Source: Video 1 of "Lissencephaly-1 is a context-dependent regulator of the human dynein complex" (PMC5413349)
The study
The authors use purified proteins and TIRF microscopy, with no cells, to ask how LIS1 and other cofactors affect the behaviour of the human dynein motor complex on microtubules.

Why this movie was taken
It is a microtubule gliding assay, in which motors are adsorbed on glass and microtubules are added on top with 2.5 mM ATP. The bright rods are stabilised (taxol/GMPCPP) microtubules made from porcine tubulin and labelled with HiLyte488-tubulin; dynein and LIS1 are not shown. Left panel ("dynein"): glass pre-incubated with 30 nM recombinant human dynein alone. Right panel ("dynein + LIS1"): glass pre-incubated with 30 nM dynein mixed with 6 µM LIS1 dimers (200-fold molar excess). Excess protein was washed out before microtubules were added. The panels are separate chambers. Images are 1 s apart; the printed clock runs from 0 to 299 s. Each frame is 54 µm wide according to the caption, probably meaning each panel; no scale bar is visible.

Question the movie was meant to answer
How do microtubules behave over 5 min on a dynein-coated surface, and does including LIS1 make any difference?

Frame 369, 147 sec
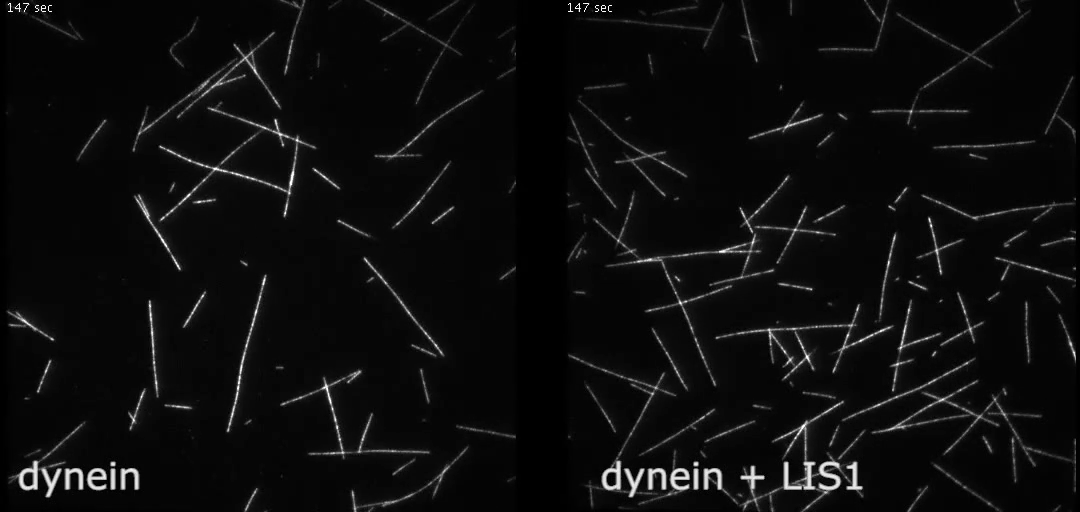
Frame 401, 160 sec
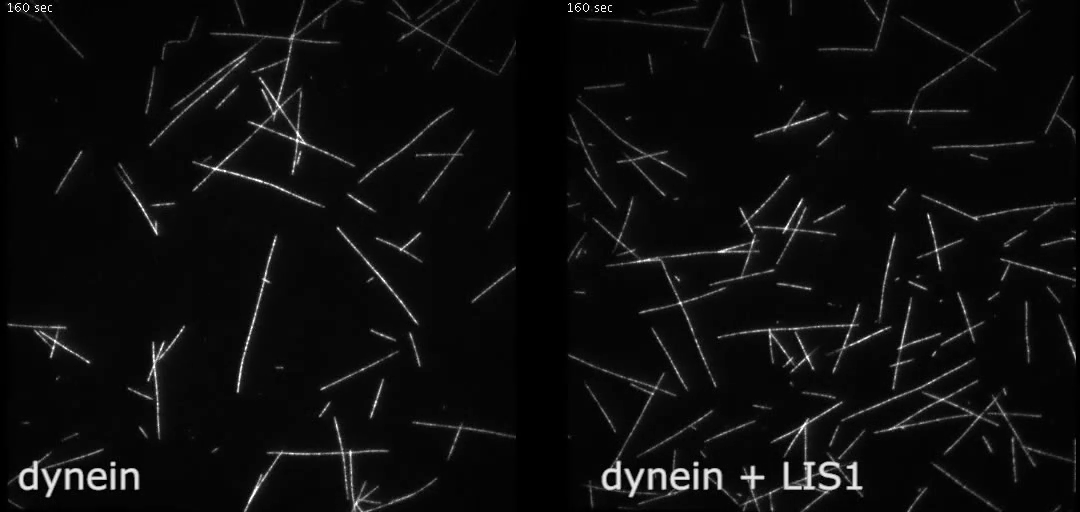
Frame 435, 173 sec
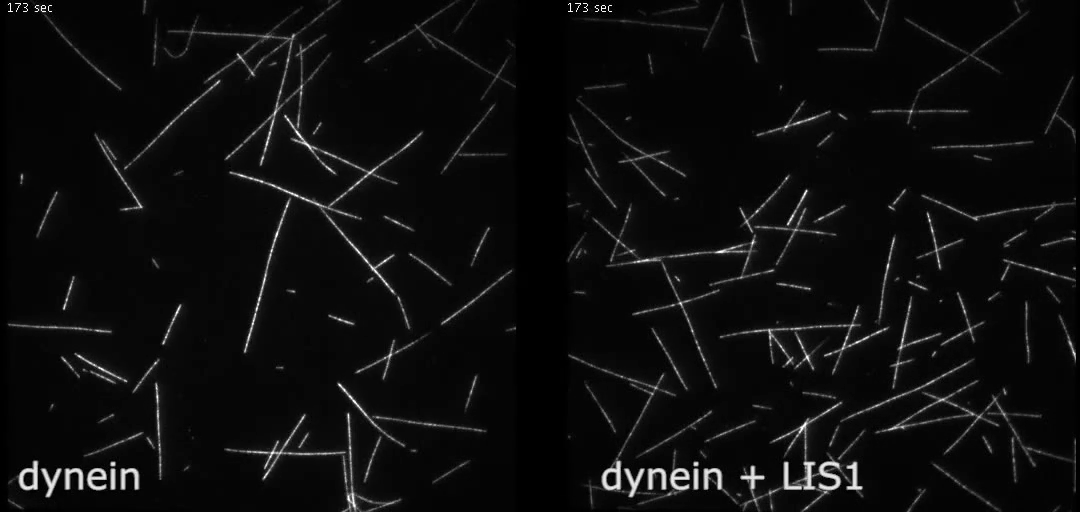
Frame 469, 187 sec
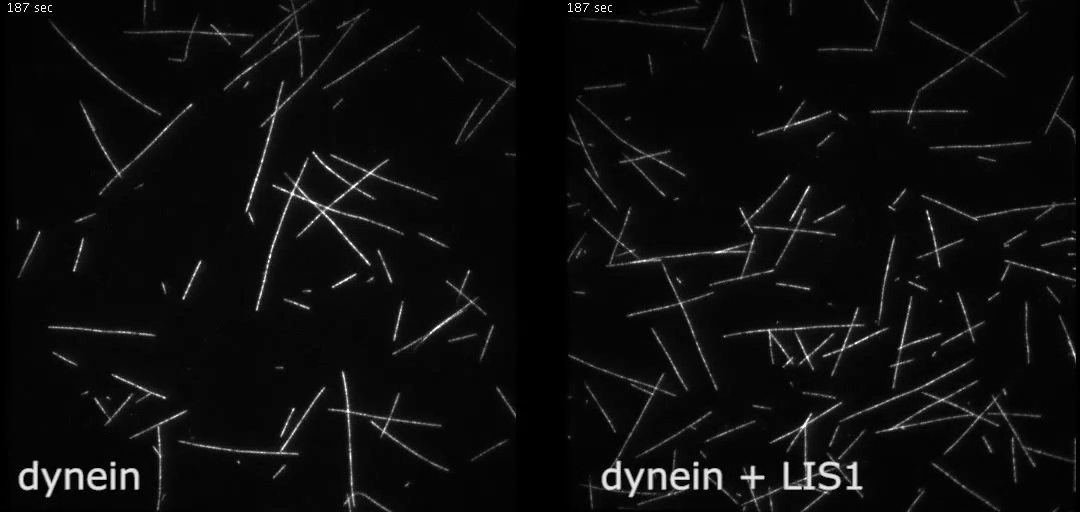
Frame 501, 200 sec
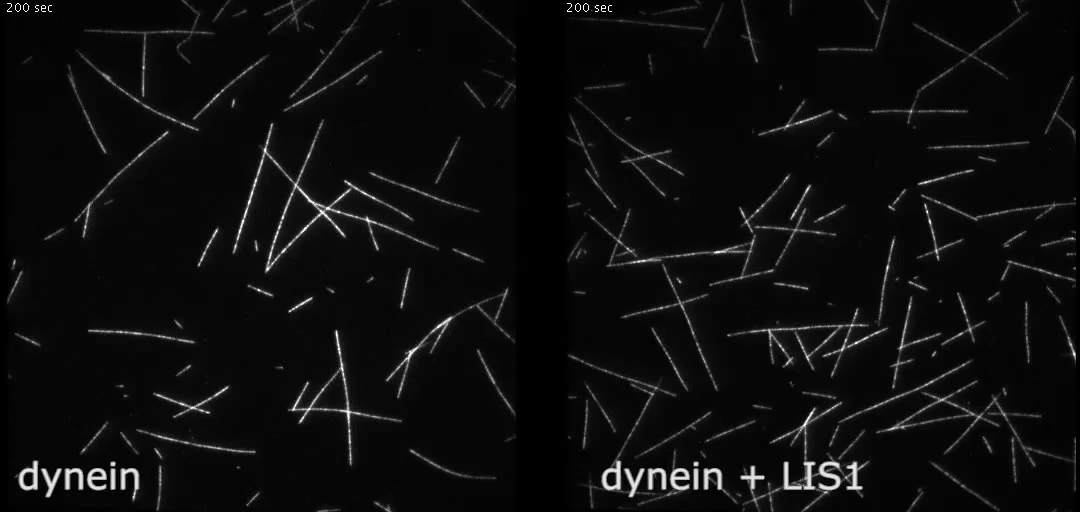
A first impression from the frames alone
With LIS1, some microtubules glide faster while the front is off the glass and slow or stop when it settles. Seen: one rod slides at about 0.15 µm/s until 143 s and almost stops when its front settles at 144 s. Another moves at about 0.12 µm/s as its front settles by 248 s. A third slides about 1.6 µm by 274 s and stops once flat by 281 s. Known: without a brake, gliding speed depends little on motor number, as in the dynein-alone chamber. Inference: each added motor with LIS1 may bring net drag, so speed would fall as contact grows. That would be a mechanical sign of slow release or idle anchors rather than simple loss of motor force. Only three cases, picked by eye.

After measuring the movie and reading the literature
Settling on glass does not reliably stop microtubules
With LIS1 present, two of six microtubules whose raised front landed on the glass stopped as it landed, but the other four did not follow that rule, and some microtubules lying flat also stop and restart.

Missing tests first: motor number or LIS1 under each rod is invisible, no dilution series or LIS1 mutant exists, and I have no matched raised-front measurement in dynein alone. The test that could be run, looking at further raised-front rods, came out against the claim.

LIS1 nearly halts microtubule gliding on dynein-coated glass, but a minority creep. The first reader proposed that some creep faster while the front is off the glass and stop when it settles, as if each added LIS1-dynein were a brake.

The three rods are real. F moved at about 0.20 µm/s and stopped 2-3 s after settling. M moved at about 0.40 µm/s, faster than the reader's estimate, and was still after landing. O does not fit: its rear barely moved for 60 s with its front probably raised, then sped up, and was slowing before the front landed. It then crept on at 0.025 µm/s.

Three further landings were examined. E barely moved with its front half raised and was still soon after landing, apart from a possible brief step. D and K moved little while held by their rear ends and faster once flat, though their speed before landing rests on a dim spot. So 2 of 6 rods show the claimed stop. All three of the reader's rods cross another microtubule, which lifts and swings the rod.

Flat rods also change speed without landing. Of 16 hand-chosen flat stretches, 3 met a strict stop criterion and 3 a restart criterion, 5 different rods in all. Eleven met neither, so F and M stopping so close to landing is not dismissed as chance. Of 9 landed rods, 5 clearly slowed between the first 10 s and 30-50 s; C hardly changed, I and E were essentially still, and M sped up. Some long flat rods kept gliding.

In dynein alone, speed hardly depends on length, as the reader assumed; in LIS1 that test is too weak to judge.

The paper plots inhibition and residual speeds in the three figures I opened, but the passages read do not discuss landing or pauses. The nearest other opened paper, PMC3438448, reports slowed gliding and longer attachment as means. What remains new is only the single-rod time course.

Conclusion: events seen, rule not supported. Intermittent residual gliding with geometry is the best reading (about 60%, inferred); its cause is untested. Speeds carry a possible 1.5-fold scale error; the ratios within the movie do not.

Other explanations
1. Contact adds net drag (the reader). For: F, M (2 of 6). Dynein alone shows no slowing with length (medians 0.26-0.34 µm/s over 1.4-12 µm, rho +0.18), matching the reader's premise. Against: O, E, D, K (4 of 6); long flat movers; flat restarts, including M. LIS1 speed against length: rho +0.12, but almost all rods measured still, so this test has little power. About 15-20% as the main cause.
2. Slowing with time since landing. Nine landed rods, first 10 s against 30-50 s, µm/s: D 0.063 to 0.033, J 0.040 to 0.017, K 0.069 to 0.004, A 0.066 to 0.037, G 0.032 to 0.008 slow (5 of 9); C 0.016 to 0.012 about unchanged; E 0.016 to 0 (one bin); I 0 throughout; M 0 to 0.012, the wrong way. Hand-chosen, and regression after fast starts is possible. About 30% as a contributor.
3. Geometry: F, M and O (3 of 3) cross another microtubule; a raised rod swings, and M turns on landing. F's fastest step is during its swing. Against: M's speckles travel with its rear, so its motion is real. About 35% as a contributor.
4. Repeated frames, drift or display artefact: repeats removed; neighbours stay still. Under 3%.

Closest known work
PMC5413349 (source, opened): same assay and movie; mean inhibition and residual speeds, no landing analysis in the passages read.
PMC3438448 (Huang 2012, passages opened) is the nearest other paper: Lis1 slows monomeric yeast dynein gliding by about 60% and prolongs attachment; mean speeds against Lis1 dose, no landing or contact-length test seen.
PMC4359366 (Toropova 2014, passages opened): Lis1 blocks the yeast dynein cycle; no contact test seen.
PMC4976208 and PMC3424228: abstracts only.
Left as new: only the time course of single rods (stops, restarts, slowing after landing) within known inhibition. Searches found no landing-dependent stopping, in openly licensed papers only.

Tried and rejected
Whole-panel LIS1 speed against length: most rods still, steps of about 5 nm/s, crossed rods excluded; low power. Rear-edge trackers in checks failed on background or speckle gaps; redone in a check, where D and K still failed, hence centroids and speckles. A check's automatic counts are withdrawn: it mis-tracked g and used n after it left its window; a check repairs both. E's motion after about 230 s in a check is unchecked and may be a crossing rod. Dynein-alone landings, 14 viewed by eye: no obvious stopping, but no matched raised-front before/after speed was measured. Motor dilution and a LIS1 mutant cannot be tested here.

